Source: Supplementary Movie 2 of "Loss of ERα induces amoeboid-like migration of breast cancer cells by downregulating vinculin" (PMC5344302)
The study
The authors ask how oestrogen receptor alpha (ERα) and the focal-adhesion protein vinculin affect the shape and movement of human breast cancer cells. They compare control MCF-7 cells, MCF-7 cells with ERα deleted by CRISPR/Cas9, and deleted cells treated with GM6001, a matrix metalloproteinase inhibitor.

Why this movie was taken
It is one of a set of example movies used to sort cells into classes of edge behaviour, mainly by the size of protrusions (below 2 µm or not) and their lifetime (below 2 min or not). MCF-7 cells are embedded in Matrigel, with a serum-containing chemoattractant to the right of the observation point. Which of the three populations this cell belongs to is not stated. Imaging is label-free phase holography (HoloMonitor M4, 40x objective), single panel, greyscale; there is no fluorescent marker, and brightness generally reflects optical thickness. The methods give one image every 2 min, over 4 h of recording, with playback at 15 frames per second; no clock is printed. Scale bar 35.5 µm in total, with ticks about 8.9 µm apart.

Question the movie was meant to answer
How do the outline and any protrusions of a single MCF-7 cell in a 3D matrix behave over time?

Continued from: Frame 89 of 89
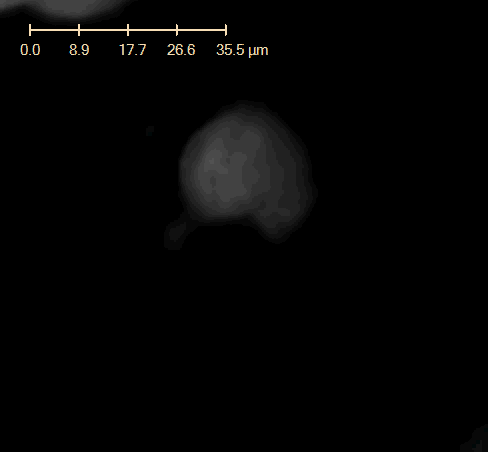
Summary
At a nominal 2 min per image, 89 frames span about 176 min, less than the stated 4 h, so times are approximate. The MCF-7 cell in Matrigel behaves like a pressurised body that repeatedly exchanges cytoplasm with thin protrusions. Myosin contraction, weak cortical sites, local actin assembly and adhesion could all contribute; none is labelled.

The cell starts with a broad apron on its lower flank (0 min), replaces it with lobes that change sides (by 22 min), and is bipolar for about 20 min (54–74 min). It loses its serum-side process within one image (76 min) and becomes three-pronged (84 min). A serum-side sheet forms by about 92 min, then splits into separate protrusions by 106 min. The cell briefly keeps one upper lobe (110 min), then shuttles protrusions between several sites until 176 min, ending with a broad serum-side bulge and a small lower knob. Large jumps of the whole field hide much of its movement. Relative to the neighbouring cluster, however, the cell moves about 12 µm serumward between 84 and 106 min, stays there until about 136 min, and has lost nearly all of that gain by 176 min. Movement in the first 80 min cannot be measured reliably.

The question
The movie answers the question partly. The cell's outline is persistently unstable: it repeatedly makes lobes, aprons and stalked knobs, mostly 5–12 µm long, so well above 2 µm. Many outlast 2 min, including the bipolar pair before frame 38 and most protrusions in frames 47–54, although the lower one nearly vanishes for one image. Others appear or vanish within one image, as in frames 38–39, 43–44 and 55–56. Large, often long-lived protrusions therefore predominate, without a lasting front or convincing chemotaxis. Measured the same way, a companion cell classed as "bleb" rarely reaches beyond 2 µm, whereas one classed as "unstable lamellipodium" closely resembles this cell.

The 2 min interval cannot resolve lifetimes near the threshold, and very thin edges may fall below the display cutoff. One unlabelled cell cannot reveal its population or the effect of ERα, vinculin or GM6001.

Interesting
First, protrusions often empty and refill at the same sites (frames 42–43, 47–54, 72–83), sometimes thinning without their tips retreating. This could mean persistent cortical weakness or adherent tethers. I am moderately confident of the reuse, but not of its cause. Faster imaging of LifeAct, a membrane marker and vinculin, with laser cutting of the neck, would distinguish these.

Second, body and protrusions trade optical thickness. From image to image the body tends to lose signal when protrusions gain it (correlation about −0.55 across the movie), most clearly at frames 76–78, when it narrows as a large apron fills and then partly recovers. In other blebbing cells, volume is likewise kept while blebs inflate (PMC9337749). I am fairly confident of the exchange, though focus and display clipping limit its accounting, and not of what drives it. Unclipped integrated phase would test mass exchange; blebbistatin would test myosin's role.

Third, protrusion and movement are only loosely coupled. The serumward advance begins as the serum-side sheet spreads, yet an equally large serum-side apron at frames 76–78 brings no advance, and the cell later moves back. Traction may depend on whether a protrusion adheres, or the matrix may hold the thick, probably nucleus-containing body. This is a guess, and the neighbour may itself move. Embedded beads would correct drift and report traction; softer gels would test confinement.

